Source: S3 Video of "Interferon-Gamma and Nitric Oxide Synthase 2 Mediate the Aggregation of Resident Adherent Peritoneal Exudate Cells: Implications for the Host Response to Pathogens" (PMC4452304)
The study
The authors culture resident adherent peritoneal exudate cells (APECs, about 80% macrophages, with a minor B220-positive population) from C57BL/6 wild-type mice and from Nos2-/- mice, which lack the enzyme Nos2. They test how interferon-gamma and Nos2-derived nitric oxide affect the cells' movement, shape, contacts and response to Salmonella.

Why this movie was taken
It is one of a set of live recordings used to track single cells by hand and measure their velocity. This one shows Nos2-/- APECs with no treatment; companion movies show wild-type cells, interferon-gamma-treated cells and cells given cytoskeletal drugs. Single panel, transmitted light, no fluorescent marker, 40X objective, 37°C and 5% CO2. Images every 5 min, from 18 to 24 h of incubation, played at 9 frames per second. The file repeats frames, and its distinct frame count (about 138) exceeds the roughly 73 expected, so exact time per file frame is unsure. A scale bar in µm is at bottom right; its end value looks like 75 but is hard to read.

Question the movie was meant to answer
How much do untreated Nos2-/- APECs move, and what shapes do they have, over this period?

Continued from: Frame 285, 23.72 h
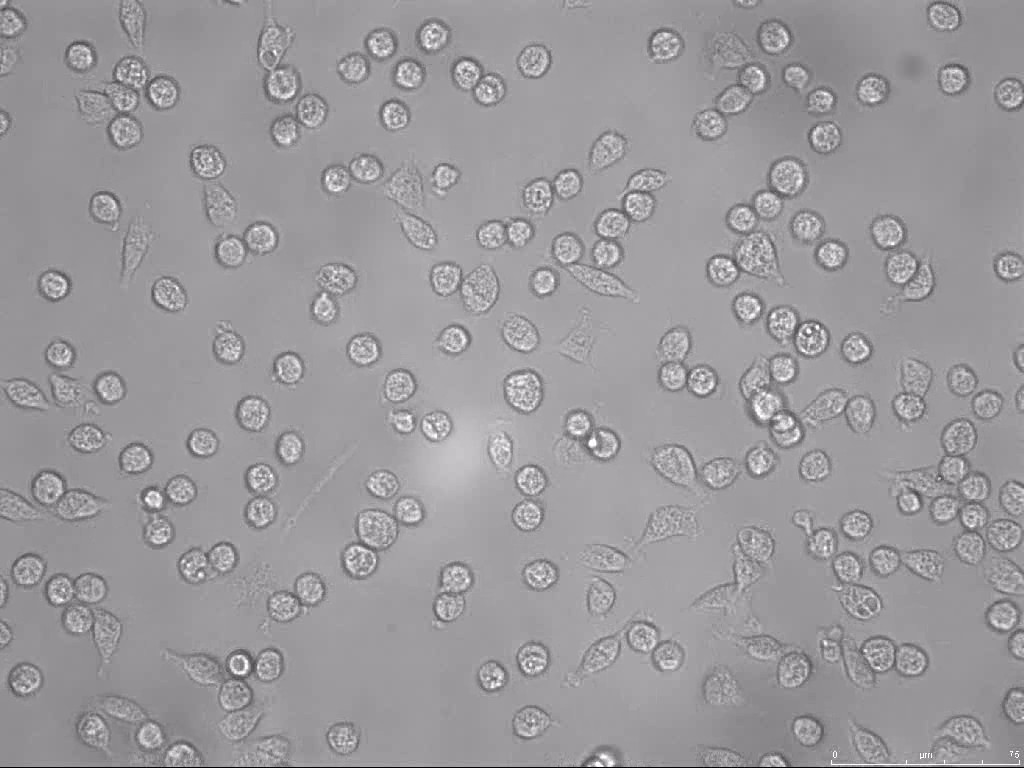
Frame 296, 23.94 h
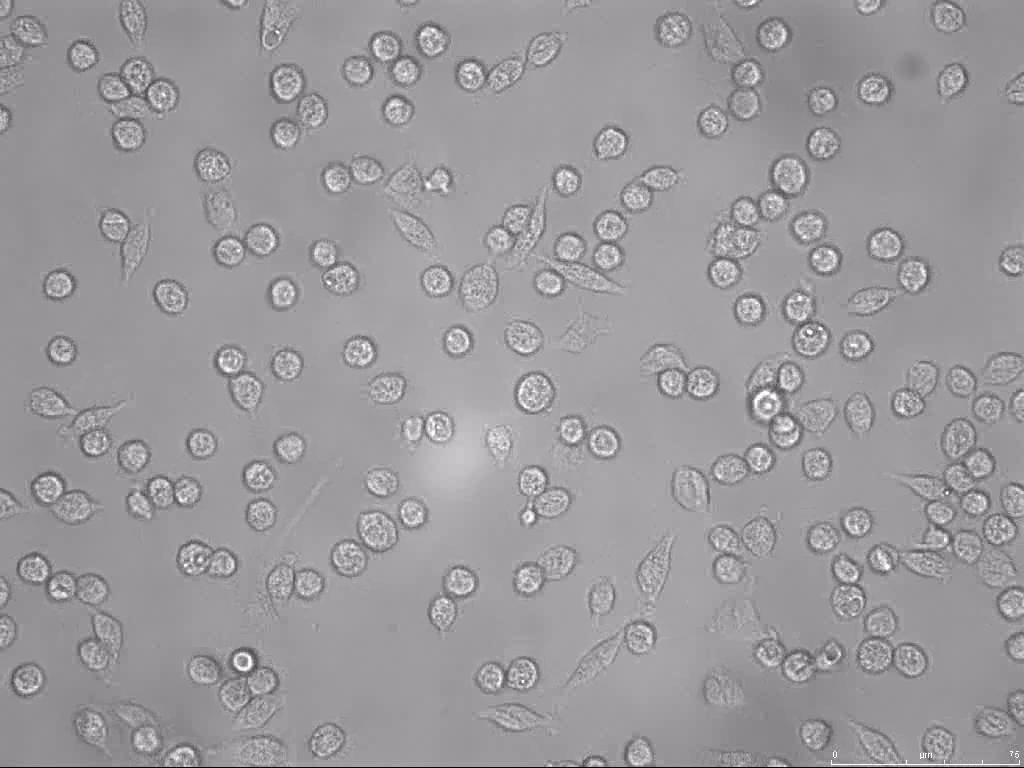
The Nos2-/- cells are still turning over shape, polarity and contacts as the recording nears its end, with no sign of settling into one form. In the group above centre, a round cell flattens into a spindle alongside a pair, while near the top a compact cell elongates and meets another tip to tip. Others contract: the teardrop cell right of centre loses its tail as its body shifts about half a width, and the tailed cell at lower left rounds up.

Farther right, a spread cell draws out from its round partner and leaves as a spindle, mostly late. Below it, a small irregular cell quits its round neighbour, stretches thin about two widths away, then apparently doubles back to wedge between round cells. That reversal again favours amoeboid crawling over drift.

The isolated tail below left of centre persists, supporting the idea of an adherent remnant. Most compact cells barely move, so baseline travel remains a minority behaviour.

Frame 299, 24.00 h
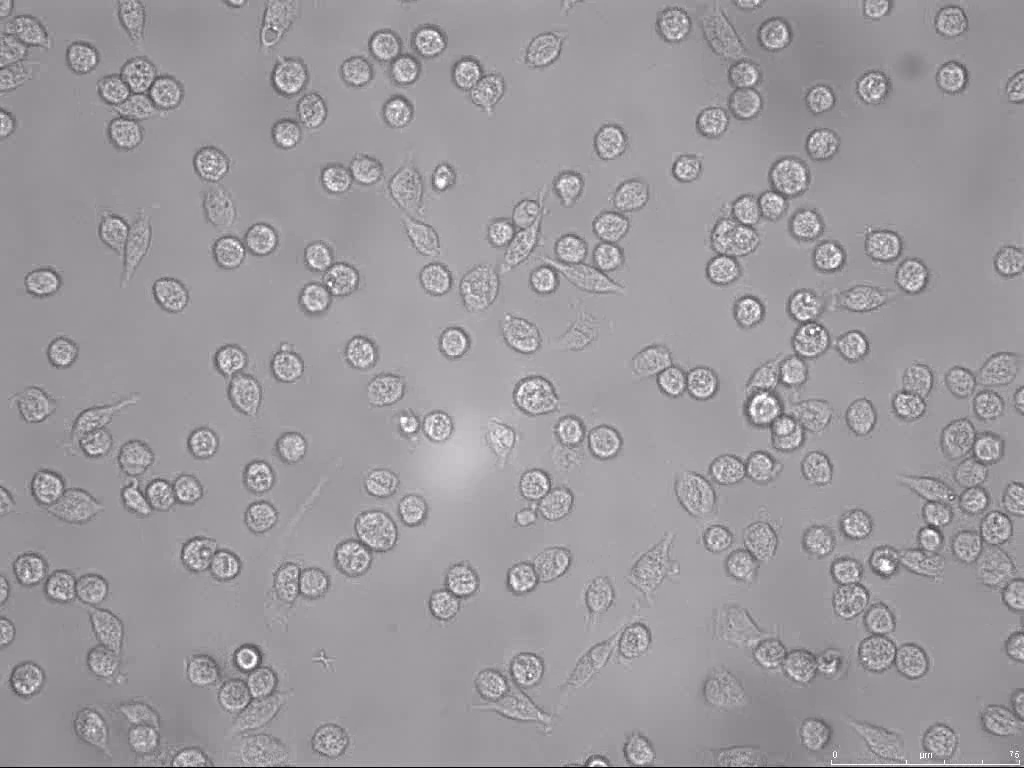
The Nos2-/- cells finish as they began, making, breaking and reshaping adhesions, all here within one recorded step. At the top, the tip-to-tip contact breaks as one member contracts against its round partner, keeping a stub of tail. Above centre, two spread cells instead join end to end, presumably through a new protrusion. A round cell left of there shifts about one width to make a pair a trio, again without elongating.

On the right, a spindle leaves one round cell and extends its front to another, while a small cell among round neighbours loses its flat process and becomes compact, as expected when adhesions release and cortical tension wins. Another spindle below sprouts side protrusions without travelling. The isolated tail persists.

Most compact cells barely move. Thus untreated cells without Nos2 still polarise and crawl, but mostly locally and in a minority; whether Nos2 changes this requires the wild-type movie.

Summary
These Nos2-/- peritoneal cells cycle between a compact, round state and a spread or polarised one. Actin-driven protrusion probably extends them, and adhesion release with myosin contraction probably shortens them, though no molecule was imaged. At 18.00 h most cells are round and a minority are flat or spindle-shaped. By 18.50 h a long spindle shortens to about half within one recorded step, so elongation is reversible and need not produce travel. From about 18.8 h a few small, irregular cells make fast, intermittent trips, with reversals among nearly still neighbours that favour active crawling over drift. Around 19.79 h some polarised macrophage-sized cells move a few widths and thread between neighbours. Between 21.26 and 21.64 h one cell appears to engulf a refractile body and still holds a bright round inclusion at 24.00 h. Near 22.93 h one cell contracts, relocates, spreads and polarises again, so rounding can be part of moving. Other bodies advance while long tails stay attached (22.93 to 23.15 h).

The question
Shape is clear: most cells are round throughout, alongside spindles, teardrops, polygons and long-tailed cells, and individuals switch between these forms. Detected compact, dark-rimmed cells fall from 144 to about 110 by 20.19 h and then stay near 105 to 125. Movement splits three ways. Compact cells that could be followed (about 12 µm wide) shift a median of 1.6 µm over 12 recordings, and fewer than 1% exceed one width; cells that flattened or left could not be followed, so this is a low estimate. The best-tracked spread cells crawl about 4 to 8 µm per recording, in bouts. Four tracked small cells average 15 to 29 µm per recording. At 5 min per recording these are about 1 µm/min for spread cells, like the roughly 1 µm/min reported for mouse macrophages (PMC4848558), and 3 to 6 µm/min for small ones. Rates are provisional: the file holds 107 distinct images, which at 5 min would span nearly 9 h rather than 6 h. In the companion untreated wild-type movie, the same tracking gives a median of 1.8 µm and 3% beyond one width. One movie of each, at different focus, cannot show that Nos2 loss changes baseline motility.

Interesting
First, small cells move several times faster than spread ones and pause at round neighbours. One thin cell can be followed from the upper-left cluster to a round cell at the top, 18 macrophage widths in 11 recordings (21.64 to 22.37 h). They may be lymphocytes or another minor leukocyte, which would skew a mean velocity. I am confident of the behaviour, not of identity. Live F4/80 and B220 labelling with tracking per cell type would test it.

Second, the refractile body disappears into one of two neighbours within a step, while another refractile body stays outside its neighbours to the end. This suggests that phagocytosis of dying cells does not need Nos2. I am fairly confident of uptake, but stacking in depth is possible and this is a single event. A pH-sensitive dye on dying cells with confocal sections would settle it.

Third, some cells advance well before their tail releases, and one tail appears to persist alone (23.72 to 24.00 h). Macrophages lacking RhoA and RhoB also keep long tails while their bodies move (PMC4848558), so tail release can be limited separately from protrusion. Delayed release is fairly secure; a shed remnant is not, since a thin link could be invisible. A membrane dye with adhesion imaging and Rho-kinase inhibition would test it.

Compact cells also become fewer in the wild-type movie, so continuing spreading is probably not specific to Nos2 loss, though focus changes add uncertainty.

